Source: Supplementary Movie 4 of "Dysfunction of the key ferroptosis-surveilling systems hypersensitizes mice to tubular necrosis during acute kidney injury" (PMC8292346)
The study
The authors study regulated forms of necrotic cell death (necroptosis and ferroptosis) in mouse kidney injury and after heart transplantation, and test Nec-1f, a small molecule they designed to block both RIPK1 and ferroptosis.

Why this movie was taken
It is the Nec-1f-treated case, paired with a separate movie of an untreated control. A heart from a wild-type C57BL/6 mouse was transplanted into the right neck of a syngeneic LysM-GFP recipient, given Nec-1f intraperitoneally at the start of the transplant procedure. The graft was filmed in the living recipient by two-photon microscopy after reperfusion. Green: GFP-labelled recipient neutrophils. Red: coronary vessels, filled with injected 655-nm quantum dots. Single panel, a 3D rendering; the methods give 21 planes 2.5 µm apart, covering about 220 × 240 µm. The printed clock runs from 0 to 26 min 44 s, about 20 s per frame; the time since reperfusion at clock zero is not printed. Scale bar 30 µm.

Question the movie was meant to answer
In a graft in a Nec-1f-treated recipient, where are the neutrophils relative to the vessels, and how do their number, position and movement behave over time?

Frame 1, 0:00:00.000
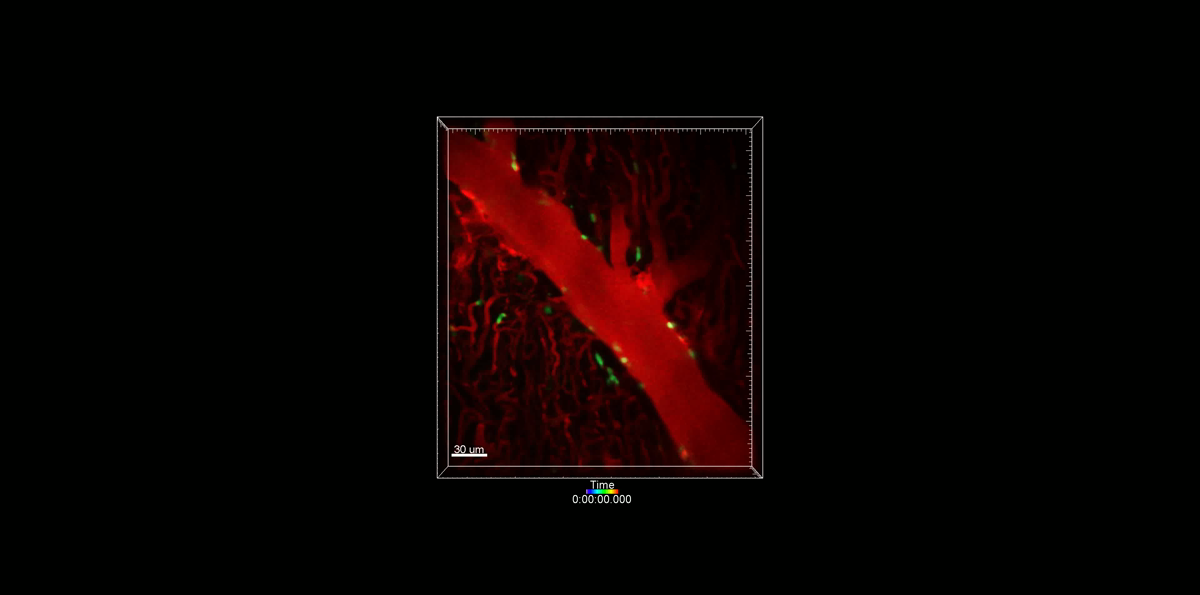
The recipient's blood now perfuses this transplanted heart, and quantum dots outline a large coronary vessel, about 50 µm wide, with side branches and a dense capillary bed running through unlabelled muscle. Because only the recipient carries LysM-GFP, every labelled cell has entered the graft since reperfusion. Neutrophils normally pass through in the blood. In other reperfused hearts, dying cells release danger signals that activate the endothelium, so neutrophils roll, arrest, crawl along the wall and cross into tissue, in mouse heart grafts mainly from coronary veins. This vessel is probably a vein, though the dye alone cannot show that. Nec-1f should block RIPK1- and ferroptosis-driven death and so weaken that signal upstream; the movie tests whether recruitment stays low.

Recruitment has already begun but is sparse: roughly two dozen neutrophils are visible. Many lie along the margins of the large vessel, where their signal overlaps the dye, as expected for cells on or in the wall. A few elongated cells lie just outside it, either extravasated or inside poorly filled small vessels. Others sit on capillaries, one where the dye column ends, so it may be plugging the lumen. I see no large clusters. One frame cannot separate arrested from crawling cells, or show the drug's effect without the control.

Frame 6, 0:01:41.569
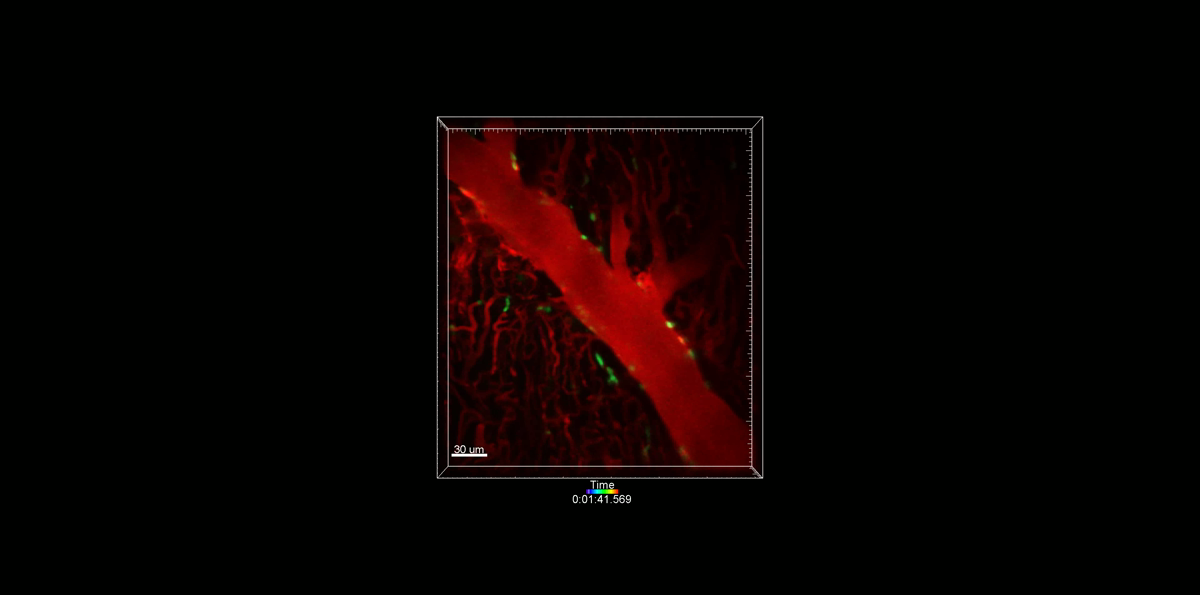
The neutrophils now sort by behaviour: some are held firmly, some crawl, and others only pass through. Cells at several points along the large vessel's wall stay put for the whole 100 s, consistent with firm, probably integrin-mediated adhesion. The elongated pair beside the vessel also holds its place. Elsewhere on the wall, cells appear and are gone 20 s later, as do cells in the capillary bed, so most probably roll or flow past; one newcomer persists for two frames.

The capillary neutrophil I suspected of plugging the lumen moves about 13 µm along it, roughly 7 µm/min, changing shape as it goes. That matches the 7–10 µm/min reported for leukocytes crawling in the heart (PMC7010807). Dye fills the lumen close behind it, so the cell is inside the capillary and still largely blocks it; slow pushing by flow is also possible. A nearby round cell puts out an extension. Between the side branches, an elongated neutrophil migrates toward the large vessel over a minute, then vanishes. It was probably inside a small, poorly filled vessel and was swept off, though it could have left the imaged depth.

Numbers remain near two dozen without clustering, so arrivals and departures roughly balance.

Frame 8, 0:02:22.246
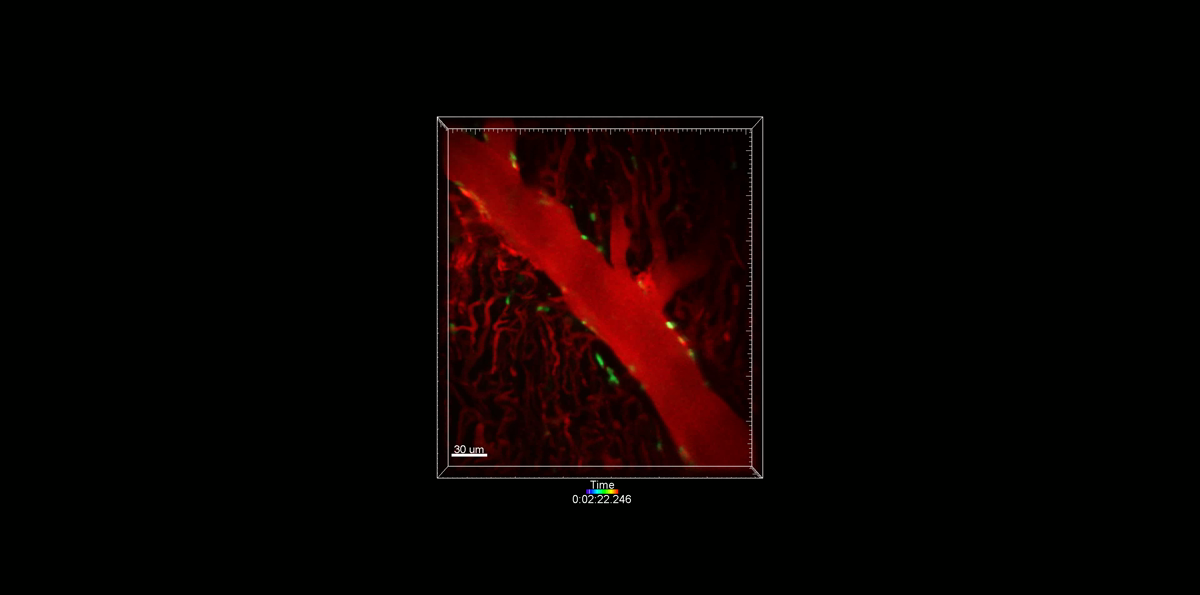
Along this vessel, brief contacts keep turning over while the firmly held neutrophils barely move. Midway, two or three bright spots line up along the wall beside the extravascular-looking pair, then are gone 20 s later. They could be a short train of rolling neutrophils, or one roller recorded at successive positions as the planes were scanned. Rolling here would be probably selectin-mediated, and these contacts do not progress to arrest. Fainter speckled patches elsewhere on the wall come and go in the same way. A small cell newly appears on the same wall, too recently to call adherent.

The cells on the opposite wall, at the first side branch and in the elongated pair keep their places, now for over two minutes, with no visible crossing of the wall. In the capillary bed, the crawling neutrophil shortens to a compact body while dye advances behind it. A separate round cell at a capillary bend, dimming since the first frame, disappears, more like a slow move out of depth than release into flow. Neutrophils still do not accumulate overall, which fits weak recruitment, though only the control can tie that to Nec-1f.

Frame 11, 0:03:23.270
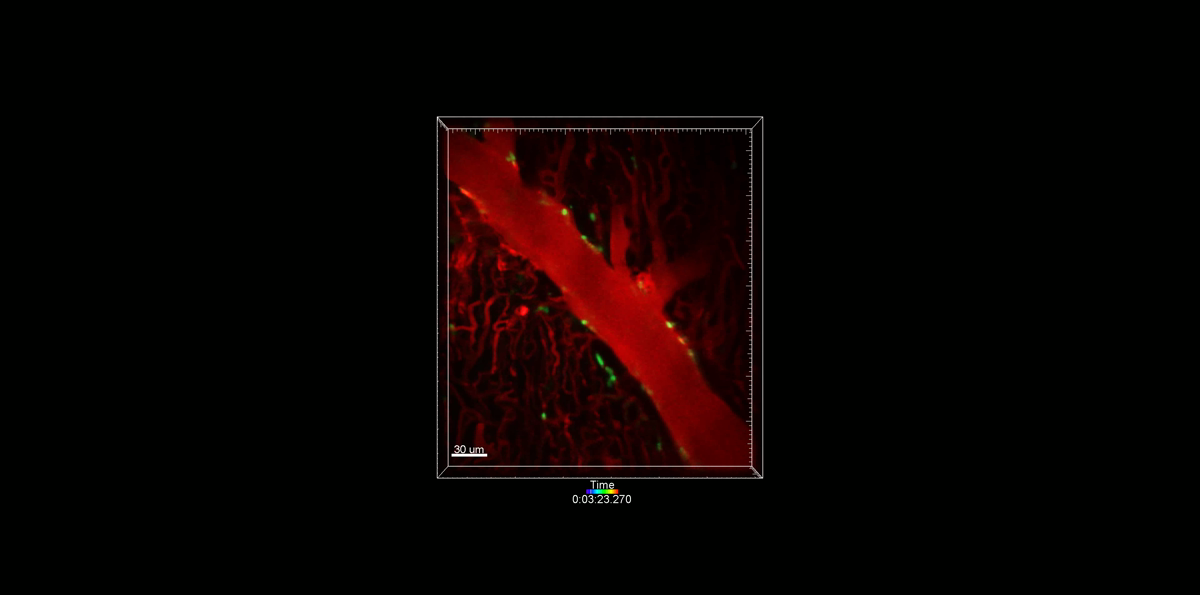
Neutrophils keep meeting the large vessel's wall, and although most contacts are still brief, one has now become attachment. The small neutrophil first seen a minute ago on the wall facing the capillary bed brightens and keeps its exact place, the first capture in this movie to look like arrest. On the shoulder of the wall between the side branches, a diffuse cell appears, then a bright one about 10 µm away, then a round one back near the first spot. One neutrophil moving that far in 20 s would exceed usual crawling speed, so this is probably slow rolling or successive visitors. A beaded streak now bridges two held neutrophils farther along, again suggesting a roller caught in transit.

The other held cells remain, yet the lower cell of the elongated pair stretches and bends in place, probably probing its surroundings. The capillary crawler fades over 40 s and vanishes, more like moving out of depth than sudden washout, and dye now fills the length of capillary it occupied. Within 20 s a cell-sized, dye-bright body then appears nearby; it could be a dye-laden phagocyte or an aggregate, as it has no clear LysM-GFP signal. One new neutrophil appears deeper in the capillary bed, but total numbers do not rise.

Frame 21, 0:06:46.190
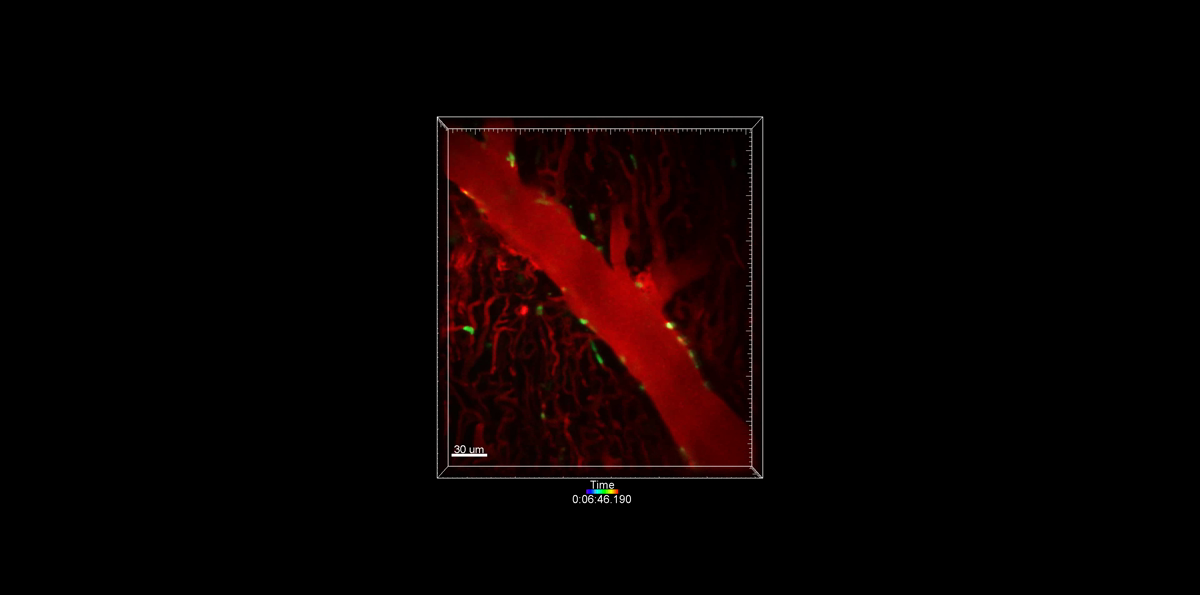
The wall still releases most neutrophils it catches, and the repeated captures now look tied to particular places. Round cells and short trains keep appearing and vanishing on the shoulder between the side branches. The beaded streak linking two held neutrophils returns about 80 s and again about 140 s after the first, suggesting that rollers share an adhesive or slow-flow lane. The held cells persist. The small neutrophil caught on the wall facing the capillary bed has now stayed for over four minutes, and a dimmer one farther along the same wall for over two, so arrest is slow rather than absent.

In the capillary bed, a bright neutrophil enters from the edge, advances about 15 µm within 40 s, then stays for a minute while changing shape. Flow probably pushed it into a narrow segment, though fast crawling is possible. Beside the vessel, the upper elongated cell stretches while the lower one fluctuates, then disappears. A thin dye column appears where the lower cell had been, so the pair probably lay inside a narrow capillary that it kept poorly filled. The dye-bright body stays fixed, fitting a resident phagocyte or stuck aggregate. Clusters still do not form.

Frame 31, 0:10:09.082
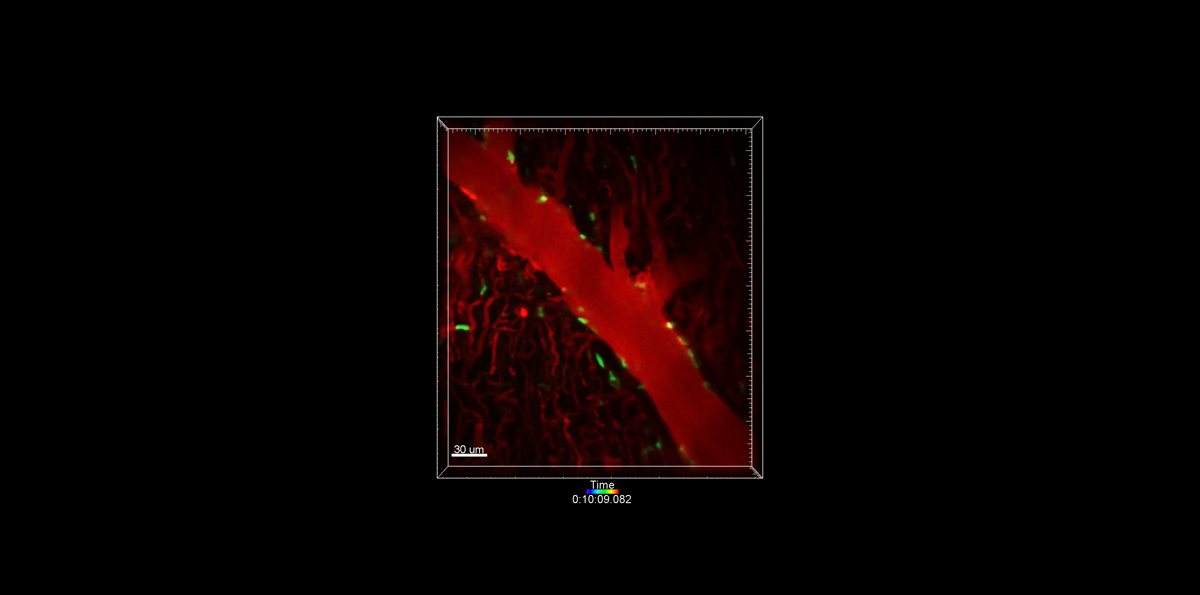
Neutrophils now appear to queue inside a narrow vessel beside the large one. Within 20 s, a winding chain of LysM-GFP signal about 40 µm long appears below the elongated neutrophil. That is too fast for crawling, so flow probably carried cells along a poorly dye-filled capillary, and some of the chain may be one cell caught at successive planes. Within 40 s the far end has gone, leaving a contorted neutrophil that persists and later compacts. Its elongated neighbour creeps a few micrometres, bends, then straightens. The thin dye column that had opened along this path disappears as the chain fills it, which strengthens the intravascular reading of the pair.

More contacts now mature into arrest: a neutrophil on the shoulder has held since about 7:47, over two minutes, and the dim cell nearer the chain brightens and stays. In the capillary bed, the cell that entered earlier remains lodged and elongates, and a second settles nearby. A dim third creeps along a capillary for over two minutes before fading, while others pass through within a minute. Retention rises slightly, but no lasting cluster or definite wall crossing appears.

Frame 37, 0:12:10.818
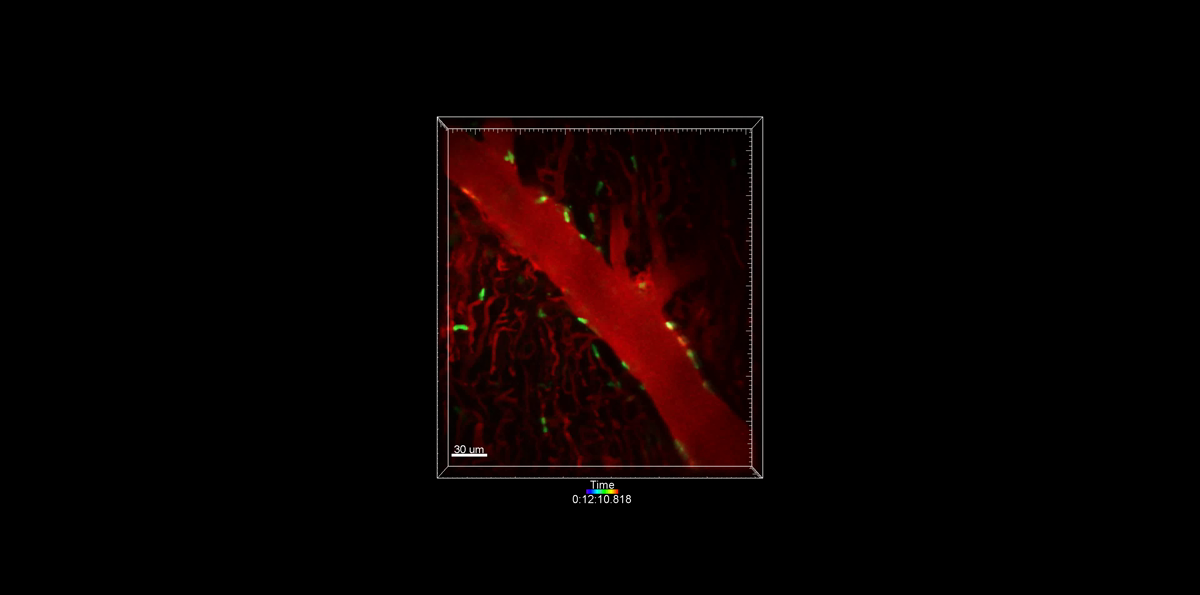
A plug held in a capillary appears to give way. The dye-bright body, fixed since 3:23, becomes a streak about 40 µm long, then is gone 20 s later. This corrects my resident-phagocyte suggestion: it was more likely an intravascular dye-laden aggregate, perhaps a microthrombus, carried off by flow and caught at successive planes. Dye along the streak's path is no brighter afterwards, so better perfusion is not evident.

On the shoulder of the large vessel, a streak of LysM-GFP signal extends from a held neutrophil. In the next frame a bright neutrophil sits just past its end and then stays for at least 40 s. This may be a roller coming to arrest, though they could be different cells.

The queue beside the vessel breaks up: its contorted lower neutrophil fades, while the upper one crawls about 9 µm away. A thin dye column at once fills the space between them, so they had been plugging a capillary. Another short chain beside a side branch clears within 20 s, but a new neutrophil between the branches persists. The lodged capillary cells remain. Retention thus grows by single cells, without clear wall crossing.

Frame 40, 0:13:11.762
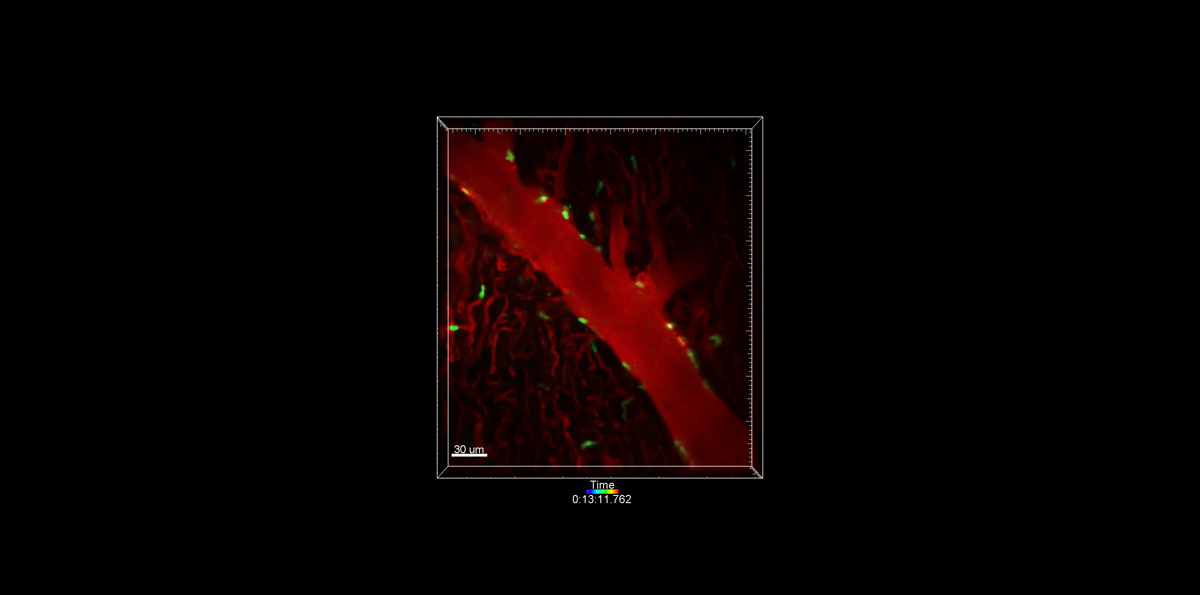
The capillary bed clears cells quickly, while the large vessel's wall loses few. Twice in about 40 s, a thin winding LysM-GFP trace appears at the same place beside the large vessel. The first is gone 20 s later, so neutrophils are probably flowing one after another through the same poorly dye-filled capillary. The last neutrophil of the queue holds for about 40 s, then leaves.

The elongated neutrophil at the edge of the capillary bed shortens and slides about 5 µm back toward the edge. If it is the cell that entered there, this reversal makes active crawling likelier than my flow-driven reading, though flow could have changed.

On the wall, LysM-GFP rises at a dye-bright patch, so a neutrophil may be lodging against trapped dye. The shoulder cells stay. A crescent-shaped neutrophil appears within 20 s, roughly 20 µm outside the opposite wall, too fast for crawling from it, so flow in an unfilled vessel is likelier than extravasation. No cluster forms.

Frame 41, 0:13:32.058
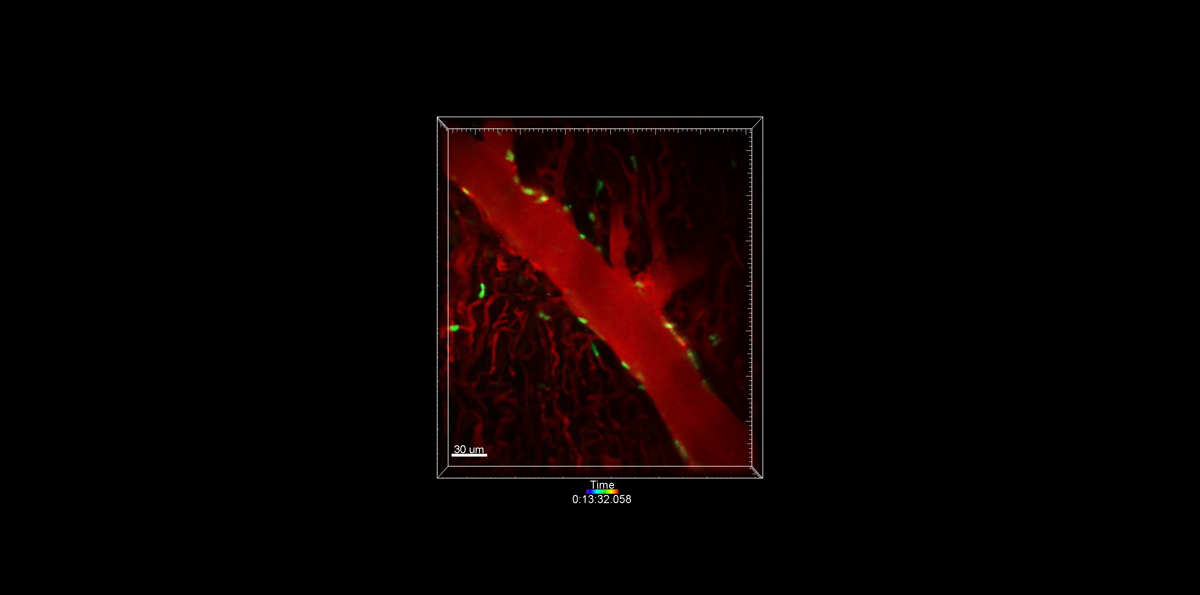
Capture on the large vessel's shoulder stays reversible: one bright neutrophil lets go while others catch nearby. The bright cell that sat over a dimmer one is gone within 20 s, leaving the dimmer cell in place. About 35 µm away along the same wall, an elongated neutrophil now lies beside the long-held one, with a smaller spot beyond it. One cell could have rolled that far, since this is much too fast for crawling, but an exchange between separate neutrophils fits as well. My statement that the shoulder cells stay therefore holds only for some of them.

In the capillary bed, an elongated neutrophil and the thin winding trace both vanish, consistent with clearance by flow. The crescent-shaped cell outside the opposite wall keeps its place but becomes dimmer and irregular, so it is probably held up and deforming, or shifting in depth. The other held cells barely move. Arrivals and losses balance over these 20 s, although more neutrophils are held now than at the start, and no wall crossing is visible.

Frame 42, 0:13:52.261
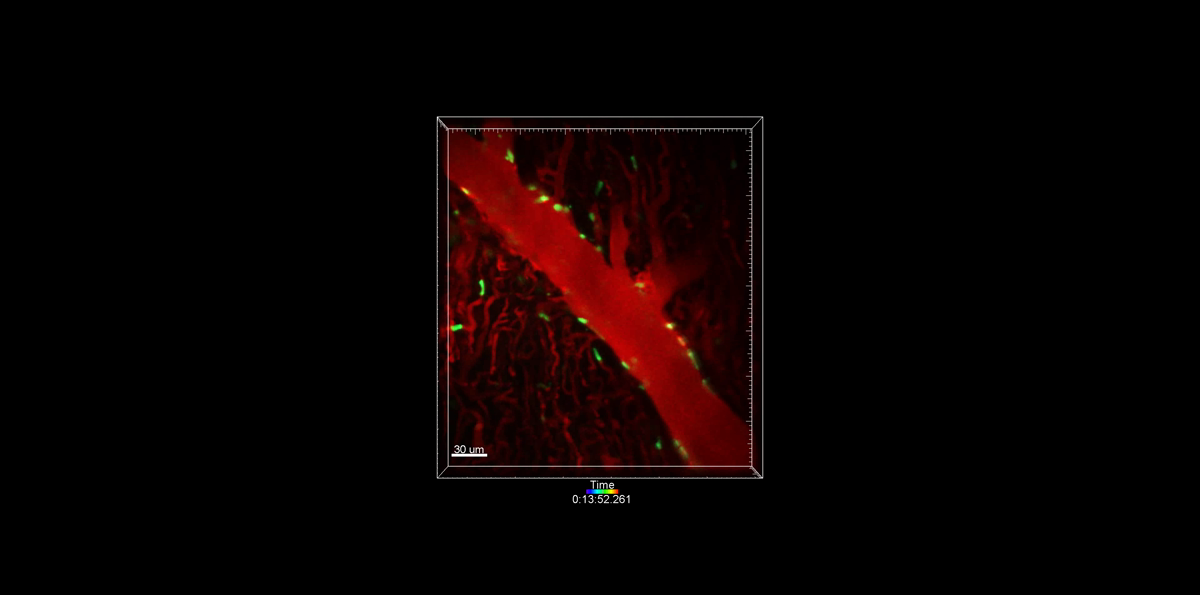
Neutrophils on the shoulder of the large vessel keep trading places. The elongated cell beside the long-held one is gone within 20 s, and a bright round neutrophil appears about 30 µm along the wall, next to the persistent dim cell. A single roller would have had to go one way in the last interval and back in this one, so exchange between separate cells now looks likelier than the single roller I offered.

The elongated neutrophil beside the vessel slides about 4 µm along its own axis, keeping its shape, and its leading end meets a dye-filled capillary. This strengthens the case that it crawls inside a poorly filled segment. The crescent-shaped cell outside the opposite wall has almost vanished, which fits release into flow or a move out of depth. Farther along the large vessel, a neutrophil appears about 15 µm outside the wall, too suddenly for crossing there to be likely. The other held cells stay, so the number retained does not change in this step.

